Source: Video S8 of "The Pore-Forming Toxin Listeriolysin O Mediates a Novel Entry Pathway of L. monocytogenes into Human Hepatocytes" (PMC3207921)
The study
The authors examine how listeriolysin O (LLO), a cholesterol-dependent pore-forming toxin secreted by the bacterium Listeria monocytogenes, acts on cultured human hepatocytes (HepG2 cell line), using bacteria, toxin-coated beads and purified toxin.

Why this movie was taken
It belongs to a set of live movies of cells given purified LLO with or without inhibitors. Here the cells are treated with 0.5 µg/ml cytochalasin D (CD), a drug that depolymerizes F-actin, and 0.5 nM LLO is added during recording. No bacteria or beads are mentioned. One panel, phase contrast, 100X objective, 37°C; no fluorescent marker, so grey levels are optical contrast only. The printed label reads "+ CD" at the start and "+ LLO + CD" at the end. The general methods give one image every 10 s for 40 min, with LLO added after 10 min, and playback accelerated 198 times; this file has 115 frames, so its exact interval and length are unsure. No clock or scale bar is visible in the first and last frames.

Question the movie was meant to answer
How do the cells' surface, edges and shape behave before and after LLO is added when cytochalasin D is present?

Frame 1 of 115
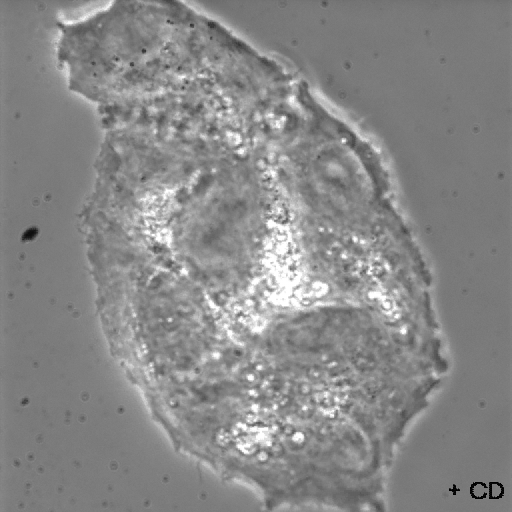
These are HepG2 hepatocytes growing as a tight island of several cells, with at least three or four nuclei discernible, one with a distinct nucleolus near the free flank. Phase-bright granules crowd around the nuclei and between neighbouring cells; they are probably lipid droplets and other vesicles, which hepatocytes hold in abundance, though phase contrast alone cannot identify them. Normally a cortical actin meshwork under the plasma membrane supports the cell's shape, and growing filaments push out lamellipodia and ruffles at free margins. Cytochalasin D caps filament barbed ends, so it blocks that growth and lets the meshwork run down.

The experiment asks which surface responses to LLO need actin. LLO binds membrane cholesterol and assembles into pores; in other work such pores admit calcium, which activates protein kinase C, Rac1 and Arp2/3 and builds actin-rich membrane projections [PMC6204736].

At this point, labelled with drug only, the cells remain spread, attached to one another and apparently intact. Their nuclei are outlined, and the free margins carry no obvious rounded blebs. Two raised membrane structures stand out: a broad curved fold on the lower cell's upper surface, and a thin veil arching over the outer end of the junction between the uppermost cell and its neighbour. Both could be ruffles left from before the drug took hold. Elsewhere the edges are thin and slightly jagged, with a few short spikes that may be retraction fibres. One frame cannot show whether these structures still move, so the frames before toxin will serve as the baseline.

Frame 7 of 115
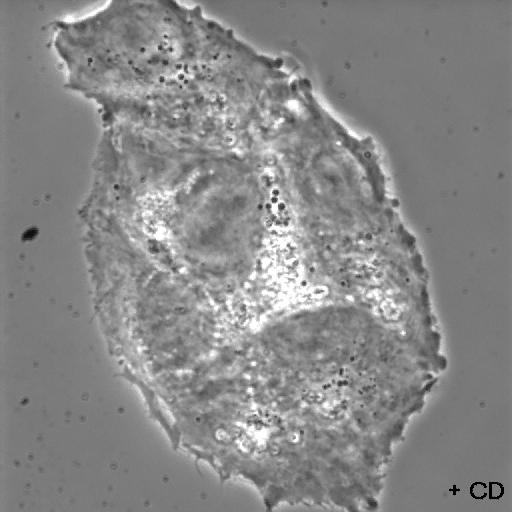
The lower cell loses the broad curved fold on its upper surface while the free margins slowly remodel, all under cytochalasin D and before any LLO is added. The fold is still plain at frame 5 and gone by frame 7, and it is missing at a focus that had shown it a few frames earlier, so the membrane really sank back. If it was a ruffle, losing filament growth would remove its support; actin is unlabelled, so this is a guess. The thin veil over the upper junction stays in place.

Along the flank beside the cell with the prominent nucleolus, the edge becomes more scalloped, with a small pointed projection building up over several frames and short, rounded knobs along it. No broad lamellipodium advances. This fits a weakened cortex: residual actomyosin tension probably gathers actin and membrane into small clumps, while remaining adhesions hold the points between them. Sharper focus exaggerates some knobs. They are small compared with true blebs, but show that the drugged edge is not inert.

The granules repeatedly switch between dark and bright as focus drifts, so they are not forming or vanishing. That reversal suits highly refractile lipid droplets, though it does not prove their identity.

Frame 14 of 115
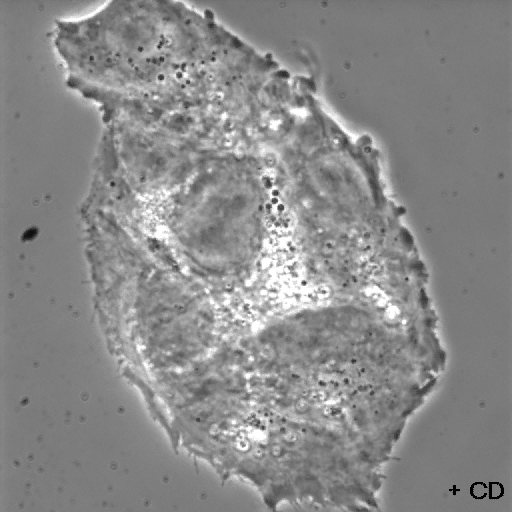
The cells keep remodelling their borders under the drug alone, pulling material into clumps rather than pushing new lamella outward. Along the free flank beside the nucleolated cell, the knobs become more discrete, and the earlier pointed projection ends in a rounded tip. The uppermost cell draws in its outer corner, and its neighbouring margin thickens into a dark, lumpy rim. Fine spikes stand out from the lower margins, probably retraction fibres held by adhesions as the membrane withdraws. Residual actomyosin contraction without filament regrowth would explain this, though actin is unlabelled here.

The thin veil that arched over the upper junction comes away from the uppermost cell's edge at about frames 9 to 11 and stands off the flank as a slender, curved process. This is membrane already raised in the first frame and now rearranging, so it is not evidence of new outgrowth.

Inside, the droplet row between cells barely shifts while granules in the lower cell rearrange, perhaps through microtubule-based transport, which cytochalasin D spares. The nuclei keep their outlines and no large blebs appear, so the pre-toxin baseline is slow edge retraction and clumping, with raised membrane settling or detaching, in cells that look intact.

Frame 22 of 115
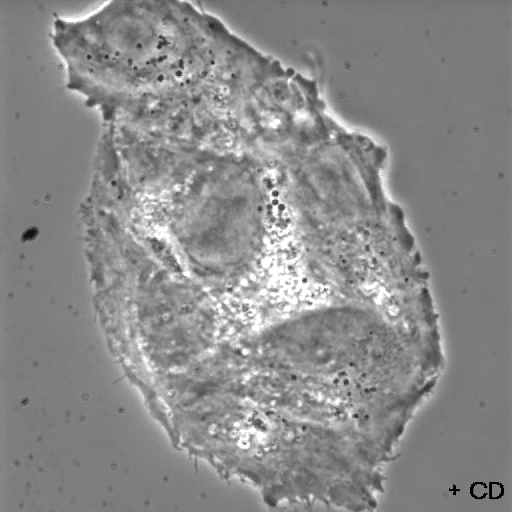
The cells are still under cytochalasin D alone, and their margins keep reshaping locally without the island advancing or collapsing. Along the free flank beside the nucleolated cell, the rounded projection broadens and becomes angular, ending in a blunt corner, while the small knob below it widens into a thicker lobe against the edge. Several knobs on the uppermost cell's outer margin flatten, and its lumpy inner corner resolves into a few short points. The clumping described earlier is therefore not a one-way build-up: knobs can merge or be drawn back in. Residual actomyosin pulling on a patchy cortex, between surviving adhesions, could do this, although force and actin are not visible here.

The droplet row between cells holds its position, and its temporary darkening reverses with focus. Nuclear outlines and cell contacts persist without large blebs, so the baseline before toxin includes small, reversible edge deformations that should not later be credited to LLO.

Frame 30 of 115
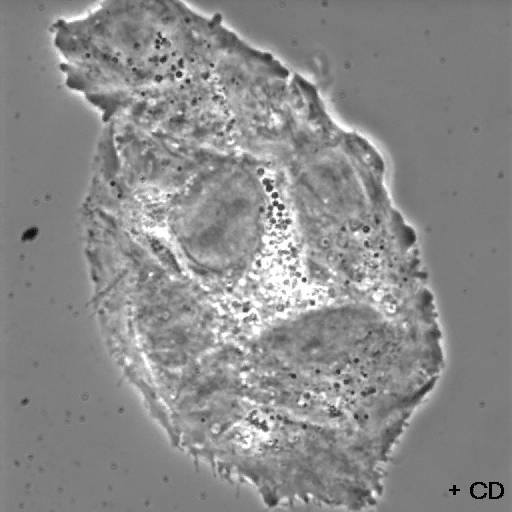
The cells remain labelled with cytochalasin D alone, and their margins keep exchanging one small deformation for another. Beside the nucleolated cell, the blunt corner rounds off within a few frames and stays as a smooth, convex edge. Farther down the same flank, the thick lobe gathers into a darker, rounded knob. The uppermost cell shows the same give and take: its lower outer margin coarsens from short points into a few broad lobes, while a small knob rises on its opposite edge.

Corner loss fits an adhesion or tether letting go, so that membrane tension smooths the edge; the growing knobs could be places where residual actomyosin gathers cortex, or where pressure swells poorly supported membrane. Phase contrast cannot separate these.

Nuclear outlines, cell contacts and the droplet row persist, and no large clear blebs form. The drugged baseline is therefore restless but bounded, with rounded knobs already present before the toxin label appears, so roundness alone will not identify an LLO effect.

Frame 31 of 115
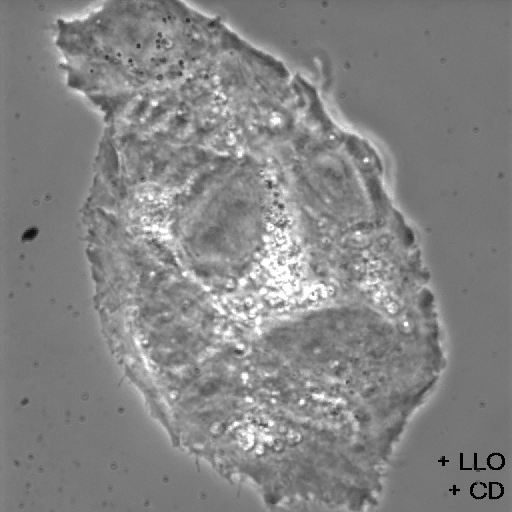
The cells now have LLO in their medium, according to the new label, but show no clear response yet. LLO is probably starting to bind membrane cholesterol and gather into oligomers. At 0.5 nM, enough pores to disturb ion balance may take minutes to build up, and early calcium entry or potassium loss would be invisible in phase contrast anyway.

The margins keep their drugged outline: the convex edge beside the nucleolated cell and the dark knob farther down that flank persist, while the uppermost cell's lobes slim a little and a small knob above flattens, all within the baseline range. No blebs swell, and cell contacts hold.

The droplets turn from dark to bright and the large central nucleus loses its crisp outline together across the island, as expected from refocusing, perhaps disturbed by the toxin addition. Neither should be read as droplet loss or nuclear swelling. This frame therefore serves as time zero for toxin effects.

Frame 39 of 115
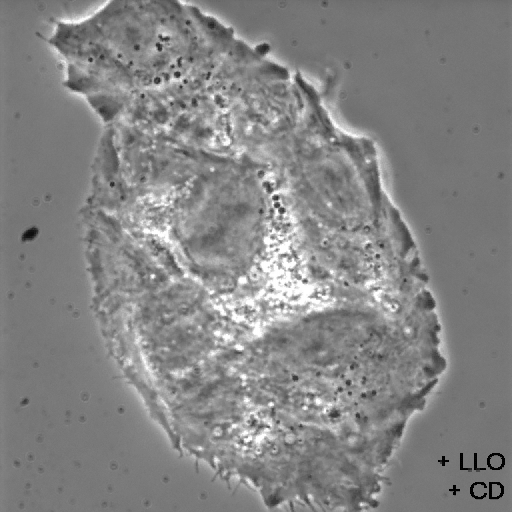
The cells still hold together early in LLO exposure, and their margins go on retracting between fixed points instead of spreading or ballooning. Beside the nucleolated cell, the convex edge is drawn late in this interval into an angular corner with straighter sides, much like the blunt corner present under drug alone. The uppermost cell's outer margin forms pointed attachments with scooped edges between them, and fine spikes extend from its tip and from the lower margins, probably retraction fibres. Residual contractility pulling against surviving adhesions would explain these shapes; calcium entering through LLO pores could strengthen it, but nothing here shows that.

The one distinct addition is a compact, dark knob that rises on the uppermost cell's far flank over the last few frames. It could be a small bleb or a cortical clump, and knobs also formed before toxin. With nuclei still outlined and no broad ruffles or widespread swelling, any LLO effect remains within, or close to, the drugged baseline.

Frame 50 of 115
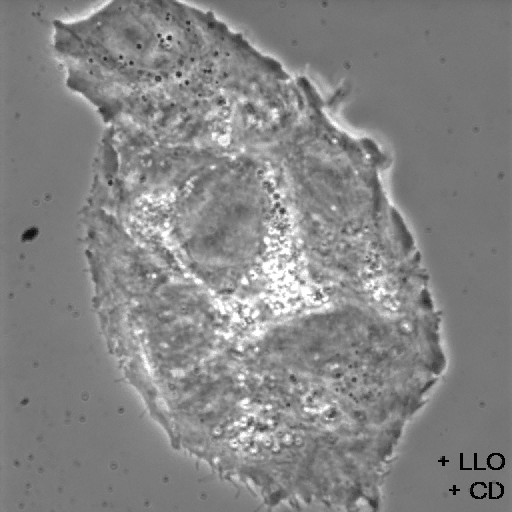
The cells now carry LLO for about twenty frames, probably several minutes, yet their response remains local edge remodelling. Beside the nucleolated cell, the angular corner swells early into a smooth, rounded lobe, which persists and by the end overhangs the neighbouring concave margin. Cytoplasmic pressure pushing out a poorly supported membrane could do this, as could residual contraction gathering cortex there; calcium entry through pores might favour either. However, the same site switched between corner and curve under the drug alone, so the toxin's part is unproven.

The uppermost cell draws in or flattens the compact knob on its far flank, so that knob was transient and not the start of spreading blebbing. The fine spikes at this cell's outer tip fade late, perhaps as tethers release. The slender process off the upper flank straightens and persists.

The island keeps its spread area and cell contacts, with no broad ruffles and no general swelling, arguing against gross membrane failure so far. The nuclei blur with focus.

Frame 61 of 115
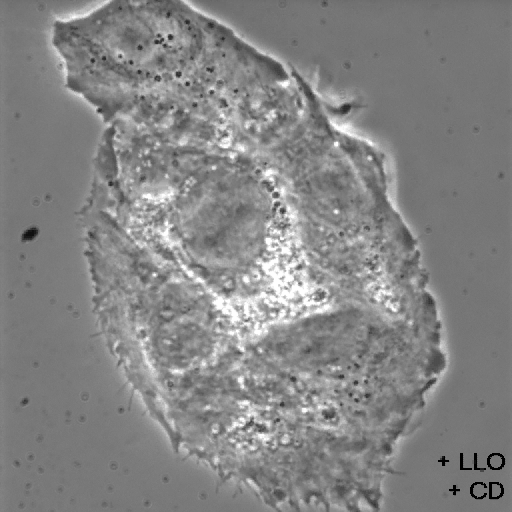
The cells now redistribute membrane at one free margin instead of blebbing more widely. Beside the nucleolated cell, the rounded lobe flattens and merges with the edge below it, filling much of the concavity it overhung. A line develops behind this margin, probably where the thick cell body gives way to a thinner skirt. Pressure could have spread the poorly supported membrane, or some filament growth may have escaped cytochalasin D; LLO pores could favour either through ion entry, but the frames cannot tell. The lobe was therefore not an expanding bleb.

The slender process off the upper flank gathers into a dark knob with a fine tail, as if its contents were being drawn together, perhaps while the tip stays tethered. Just above it, a small bright wedge opens between the uppermost cell and its neighbour at the outer end of their junction, clear by frame 57. It could be a narrow cleft as the two margins pull apart, or a fold of raised membrane. More spikes show along the lower margins, which fits continuing slight retraction, though focus nearer the substrate also makes them clearer.

Apart from that wedge, contacts and spread area hold and the nuclei do not evidently swell, so the cells still look intact, with no widespread ruffling.

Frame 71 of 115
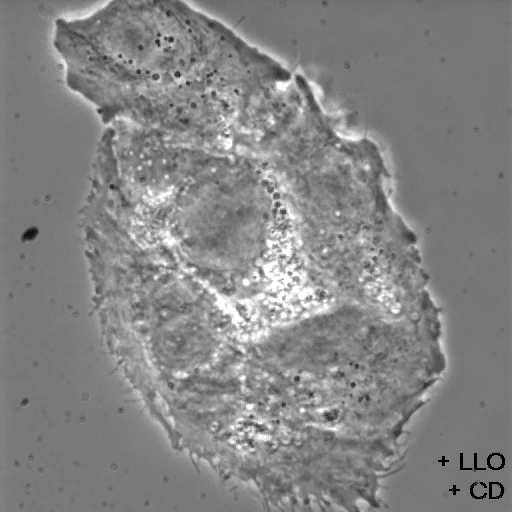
The cells pull their thin margins back into thicker, uneven rims. Beside the nucleolated cell, the skirt left by the merged lobe forms a corner by mid-interval, then narrows into a dark, scalloped rim, and the line behind it disappears. The spread was thus temporary, which argues against sustained filament-driven advance; residual contraction pulling against remaining attachments probably drew it in.

Above it, the process with the dark knob shortens toward the cell and blurs, probably lifting off the substrate. Bright, rounded forms become plainer along the same flank. They could be small blebs or raised membrane folds out of focus. Nearby, the uppermost cell and its neighbour end in separate dark tips with a bright notch between them, so their contact may be loosening at its outer end only.

Elsewhere contacts and spread area hold, with no general swelling. LLO-driven calcium entry could add to the contraction, but similar retraction preceded the toxin.

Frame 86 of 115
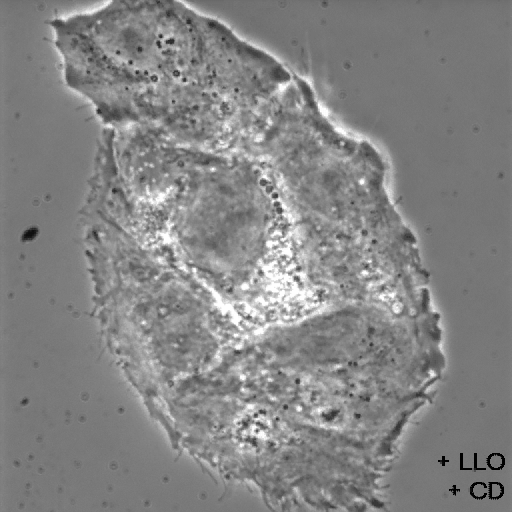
The cells take their raised membrane back toward the cell body instead of letting it grow into blebs. On the flank just below the uppermost cell, the rounded forms and the knobbed process shrink, leaving a smoother edge with faint, fine threads outside it. They were therefore transient blebs or lifted folds. Residual contraction could have drawn them in, or membrane tension flattened them; endocytic repair of LLO pores is another possibility, but no uptake is visible here.

The uppermost cell and its neighbour stay joined along most of their border. At its outer end the bright wedge narrows a little but stays open, so this small separation or fold is stable and neither tears further nor seals. At the island's opposite end, the lower cell's margin reshapes into a dark strand with a forked tip, probably as membrane withdraws between remaining attachments.

The island's spread area and nuclei show no general swelling, and no broad ruffles appear. Any pores present have not caused visible collapse, and the local remodelling still resembles the drug-only baseline.

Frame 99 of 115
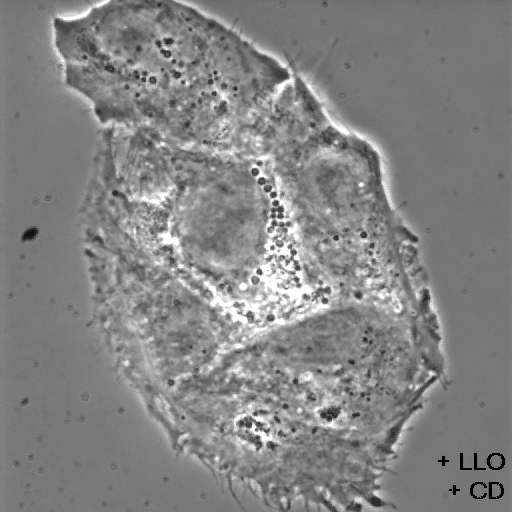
The cells go on trading knobs for smoother, tensed edges along the upper flank, but one corner now sends out thin spikes. Beside the nucleolated cell, the shallow notch in the upper flank fills out into a continuous convex margin. Farther down the same flank a thin skirt is plain outside a line marking the thicker cell body, and small ring-like folds gather on it by frames 98 and 99. Where the flank turns at the island's far corner, a pair of spikes lengthens from short stubs at about frame 88 to about a fifth of the central nucleus's width. The corner itself hardly withdraws, so slow filament growth escaping cytochalasin D fits better than simple retraction fibres, though membrane drawn along a tether could look the same. The uppermost cell loses short spikes from its outer corner, leaving concave margins between points, which suggests tether release. Residual contraction between surviving adhesions could shape these arcs.

The nucleolated cell's nucleus regains its outline and nucleolus as many droplets turn dark across the island at one step. That shared change is refocusing, not droplet formation, but it shows a nucleus without obvious swelling or condensation. Contacts and spread area hold, with no broad ruffling or widespread blebbing, so gross membrane failure remains unlikely; smaller pore leaks would go unseen.

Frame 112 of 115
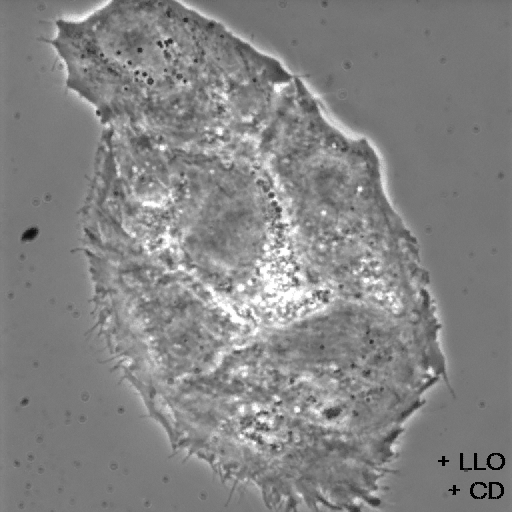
The nucleolated cell raises a short row of pale, rounded blisters along its lower flank and then lets them sink. By frame 105 three stand between the thin skirt and the dark margin, each up to about a fifth of the central nucleus's width; at least the largest is still clear after the focus step at frame 106, and by frame 112 the row has largely flattened. They could be small blebs, where pressure lifts membrane from a weakened cortex, or folds arching up as the edge draws in. No such pale row formed on this flank under the drug alone, so a contribution from LLO is possible, but a few short-lived blisters in one cell do not establish it.

Elsewhere the cells keep their small-scale give and take. Higher on the same cell, the convex margin draws back into an angular corner with a scooped edge above it, as this corner also did before toxin. The uppermost cell smooths its outer margin into concave arcs between points. A spike at the island's far corner lengthens to about a third of the nucleus's width, which looks like real extension; other fine spikes became clearer when focus moved toward the cell base, which also dims the droplets and blurs the nuclei.

The island keeps its spread area within about 2% and its contacts, without broad ruffles. In the study's companion recording, HepG2 cells given the same 0.5 nM LLO without the drug threw out broad flaps from about 15 frames after addition. The contrast fits an actin requirement, although nothing here shows that pores formed.

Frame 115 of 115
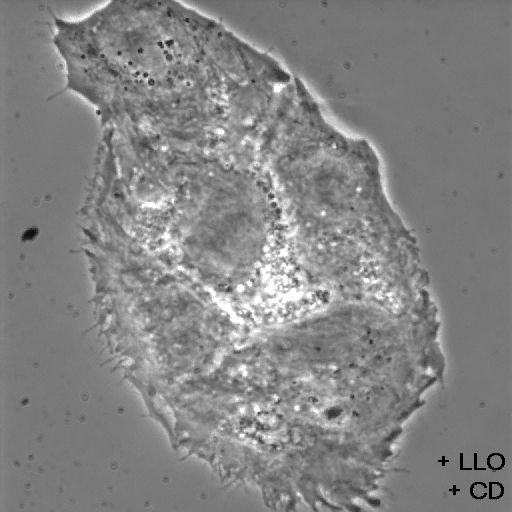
The cells end the recording much as they were: still spread, still joined, and adjusting only their finest edge structures. The uppermost cell shows a thin spike at its lower outer corner, while the long spike at the island's opposite corner shortens to less than half its length within a frame or two and the margin beside it rounds slightly. Such a quick loss suggests a tether released or drawn in, although swinging out of focus could add to it; the new spike could be a tether left by slight withdrawal, or a little filament growth escaping cytochalasin D. The angular corner beside the nucleolated cell and the droplet row stay put.

Across the whole LLO period, the cells never build broad ruffles, bleb widely or collapse, and most edge changes have counterparts before toxin. In the companion recording, the same 0.5 nM LLO without the drug kept HepG2 margins ruffling and widened the island by about a tenth, so this dose can act. Cytochalasin D therefore probably blocks the actin-driven projections that LLO-triggered calcium entry is known to raise [PMC6204736]. A pore readout, such as calcium or dye entry, would still be needed to show that the toxin worked in this dish.

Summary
HepG2 cells hold their shape through cortical actin, membrane tension and adhesions. Cytochalasin D blocks filament growth at barbed ends, and residual actomyosin probably keeps pulling. If toxin addition at frame 31 marks 10 min, frames are about 20 s apart and the movie lasts about 38 min (inferred).

Under drug alone (frames 1-30, about 0-10 min), the cells stayed spread and joined. A raised fold on the lower cell sank by frame 7, and a veil over the upper junction came away as a slender process. Free edges gathered into knobs, lobes and points that often reversed.

After LLO addition, frames 31-50 (about 10-16 min) showed similar remodelling. Beside the nucleolated cell, a rounded lobe formed by frame 50, merged with the neighbouring edge by 61 (about 20 min), and withdrew by 71 (about 23 min). A small bright wedge opened at the outer end of one junction by frame 57 and stayed. Raised forms on the upper flank, clear at frame 71, shrank by 86 (about 28 min). A few pale blisters rose on the lower flank by 105 (about 35 min) and largely sank by 112. The island neither collapsed nor visibly swelled. LLO could insert pores and admit calcium, but neither was measured.

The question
With cytochalasin D present, the cells' edges remodelled locally before and after LLO, while overall shape and contacts held. Spread area stayed within about 2% of baseline and outline turnover rose only slightly (about a fifth to a quarter). Frames 1 and 22 show the drugged baseline; 50, 86 and 115 show no broad ruffles, widespread blebbing or rounding after toxin.

The study's companion movie (Video S6) gives the same 0.5 nM LLO without the drug. There the HepG2 cells threw out broad flaps from about 15 frames (about 5 min) after addition, kept ruffling, roughly tripled their outline turnover and widened by about 10%. LLO pores are known to admit calcium and drive Rac1- and Arp2/3-dependent actin projections [PMC6204736]. Together these support the reading that LLO's large surface response needs filament growth. The limits are one field per condition, focus drift that obscures fine spikes and folds, and no proof that pores formed in the drugged dish.

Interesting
1. The uppermost cell and the upper flank of the nucleolated cell lose many knobs and lobes between frames 22 and 115, leaving smoother arcs. LLO might raise membrane or cortical tension, or the cells might adapt to the drug. The smoothing is fairly secure, its cause is not. Compare drug-only cells over the same time, with tether-force measurements and myosin inhibition.

2. Spikes and dark wedges look more prominent along the lower margin in frames 86-105 than in 22, and corner spikes lengthen from frame 88 to 112 before one shortens abruptly. The corner growth is fairly secure and suggests some filament growth escaping the drug; the wider increase is less certain because focus changes, and retraction fibres remain possible. Image labelled actin and paxillin at fixed focus, and repeat with latrunculin.

3. The lower cell gathers a compact cluster of dark, round droplets, small at frame 30 and larger through 71 to 99. It could be lipid droplets collecting, perhaps by microtubule transport, although refocusing sharpens it. Confidence is moderate for clustering and low for any link to LLO. Use z-stacks with a neutral-lipid dye and a lysosomal marker.

